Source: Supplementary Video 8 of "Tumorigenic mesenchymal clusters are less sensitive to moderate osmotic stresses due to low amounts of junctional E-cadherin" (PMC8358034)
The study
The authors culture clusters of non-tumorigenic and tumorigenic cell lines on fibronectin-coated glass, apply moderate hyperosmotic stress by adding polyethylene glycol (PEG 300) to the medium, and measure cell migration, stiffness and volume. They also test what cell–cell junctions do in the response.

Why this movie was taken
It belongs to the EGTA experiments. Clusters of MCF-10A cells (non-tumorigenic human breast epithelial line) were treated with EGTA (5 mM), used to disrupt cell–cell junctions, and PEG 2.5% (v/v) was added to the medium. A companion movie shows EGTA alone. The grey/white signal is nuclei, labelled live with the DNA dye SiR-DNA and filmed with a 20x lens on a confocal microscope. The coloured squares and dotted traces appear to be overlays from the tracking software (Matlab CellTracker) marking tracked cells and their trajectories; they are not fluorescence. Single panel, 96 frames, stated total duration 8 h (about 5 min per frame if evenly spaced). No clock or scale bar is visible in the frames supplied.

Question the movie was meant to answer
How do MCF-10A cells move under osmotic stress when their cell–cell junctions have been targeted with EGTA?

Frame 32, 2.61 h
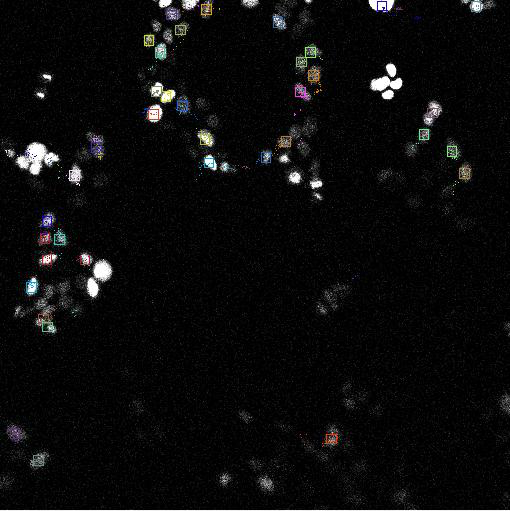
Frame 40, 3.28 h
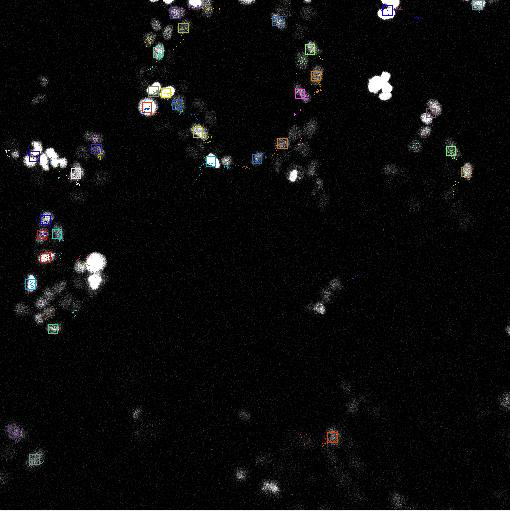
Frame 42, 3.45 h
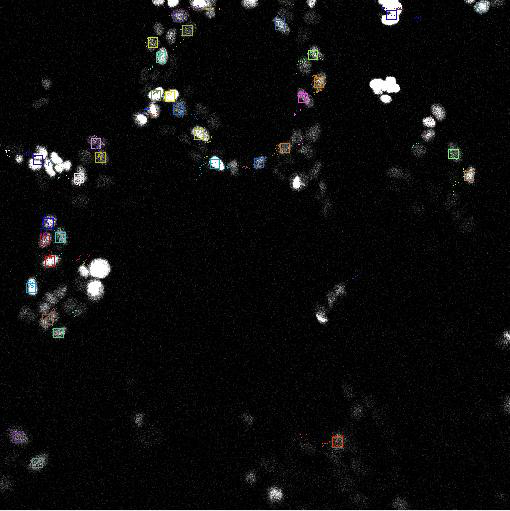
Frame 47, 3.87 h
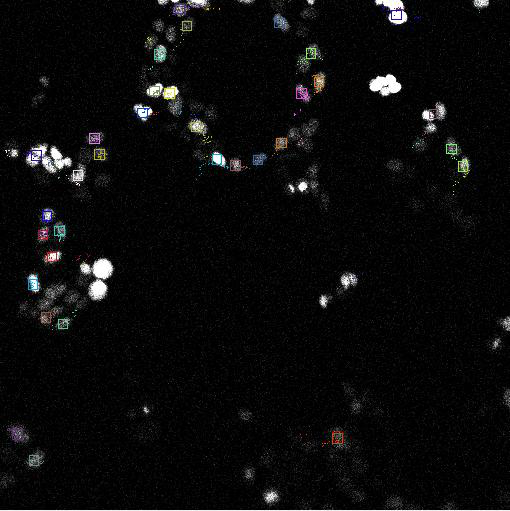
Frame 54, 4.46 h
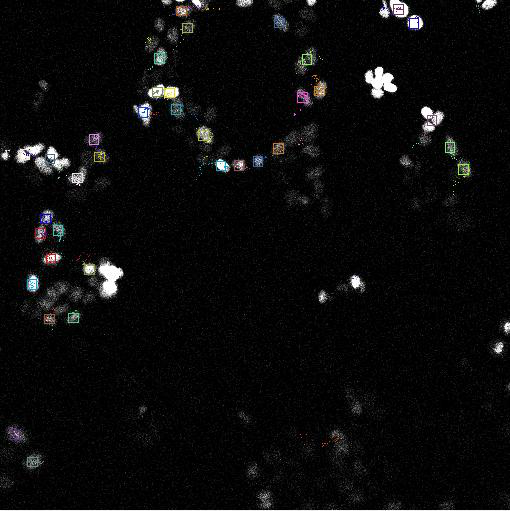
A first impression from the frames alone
Two adjacent rounded cells start rounding about an hour apart but change within the same frame. Frames: the upper nucleus is large and round from about 2.5 h and the lower from about 3.45 h. Both stay round with no visible plate until about 4.4 h. By 4.46 h both are lobed or irregular, and by 5.56 h four small bodies lie where two nuclei stood. Established: neighbouring cells normally leave mitosis independently, and cells that share cytoplasm can leave together. Inference: possibilities are sisters joined by an open bridge or a binucleate cell, synchronous mitotic slippage, multipolar division giving lobed nuclei, or a shared mechanical or focus change. The long round phase contrasts with the roughly half hour from swelling to splitting in the left group.

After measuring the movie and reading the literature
Two neighbouring cells divide separately, about 35 minutes apart
Two touching cells that looked as if they left division at the same moment in fact changed about 35 minutes apart, although both had stayed round for longer than four other dividing cells in the same movie.

The first reader saw two bright neighbours in the lower-left cluster round up an hour apart yet change together at 4.46 h, and suggested shared cytoplasm, slippage or multipolar division. Following every frame removes the central point.

The rounding is real. The upper nucleus swells at frame 30 and stays round to frame 53, about 2 h. The lower swells gradually to frame 42 and stays round to frame 60, about 1.6 h. A small field shift at frame 42 makes the lower onset soft.

The joint change is not real, in the one pair available. I measured each cell's free edge, away from the contact. The upper edge breaks at frame 54 (variation 0.03 to 0.32); the lower stays circular through frame 60 and breaks at frame 61 (0.07 to 0.45). This order holds at all eight threshold and arc settings. In frame 61 the lower cell becomes two bars, and by frame 62 two bodies with a dark gap. The exits are seven frames, about 35 minutes, apart. One measurement leans the other way: the lower outline shrinks a little at frame 54 (radius 9.6 to 8.6 pixels), but it recovers and stays round. At that frame the upper cell's products lie against it, which is probably why it looked lobed. Objects elsewhere did not change, so the field did not refocus.

The best reading is two independent divisions. The lower is two-way on its appearance. The upper probably is, but its paler product fades at frame 56, and a small protrusion at frames 54-55 leaves multipolar division or slippage open. About half the thresholded pixels are clipped, so the missing plate means little. Bridges and spindle poles cannot be tested here.

What survives is the long round phase of 2 cells: 1.6 and 2.0 h against roughly 0.5-0.6 h in 4 other divisions under the same treatment. One S4 cell, with PEG but no EGTA, took about 1.4 h and split normally. The cause is untested. MCF-10A cells without proper junctions are already reported to take about 98 rather than 62 minutes. SiR-DNA did not lengthen mitosis in two studies; intense 488 nm light does in another line.

The source paper uses this movie for migration speed; none of its five figures nor its supplement text addresses division. The synchrony was an impression from skipped frames: the stills omit frames 53 and 61, where each cell's state is decisive. Low interest.

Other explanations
1. Shared cytoplasm, open bridge or binucleate cell giving joint exit. For: the cells touch. Against: exits 35 min apart; the nuclei lie apart before frame 30. A bridge itself cannot be seen or excluded; joint exit can. About 3%.
2. Synchronous slippage. Against: the lower cell separates into two bodies at frames 61-62. Slippage of the upper cell alone, to a lobed nucleus, about 10%.
3. Multipolar division of the upper cell. For: right-hand lobe and faint upper patch at frame 54; bar, paler body and small protrusion near (119,281) at frame 55. Against: no third body persists separately. About 15%.
4. Whole-field focus or display change at frame 54. Against: registration and matched objects unchanged. About 1%. A local tilt or height change of the pair could explain the lower cell's brief shrinkage.
5. Cell death. For: bright, saturated, lobed. Against: few, sizeable pieces; the lower cell gives two similar bodies. About 8%.

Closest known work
Nearest, opened: PMC10729819. MCF-10A at low density, lacking proper E-cadherin junctions, take about 98 min from nuclear envelope breakdown to cytokinesis versus about 62 min, with chromosome and spindle defects. Same: cell line, poor junctions, slow division. Differs: low density instead of EGTA, no osmotic stress, nothing on neighbours' timing. After it, nothing firm is left as new here.
Also opened: PMC5962532, SiR-DNA lowers mitotic entry but hardly alters mitotic duration; PMC10509460, SiR-DNA causes anaphase bridges, duration unchanged; PMC10620154, strong 488 nm light prolongs mitosis in RPE1.
Two searches for neighbour or sister synchrony returned no matching paper.

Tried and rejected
First crop was too low; redone. Watershed areas were ambiguous where the cells touch (frames 55-56), so each cell's free outer arc was measured and checked over thresholds, arc widths and centre positions. Automatic searches for round tracks and round-then-split events fragmented or missed visible cases, including this pair, so their zero counts are not used. Comparator durations were read by eye. The bright object in S3 near (301,25) is a persistent multi-lobed clump and was not used for duration.

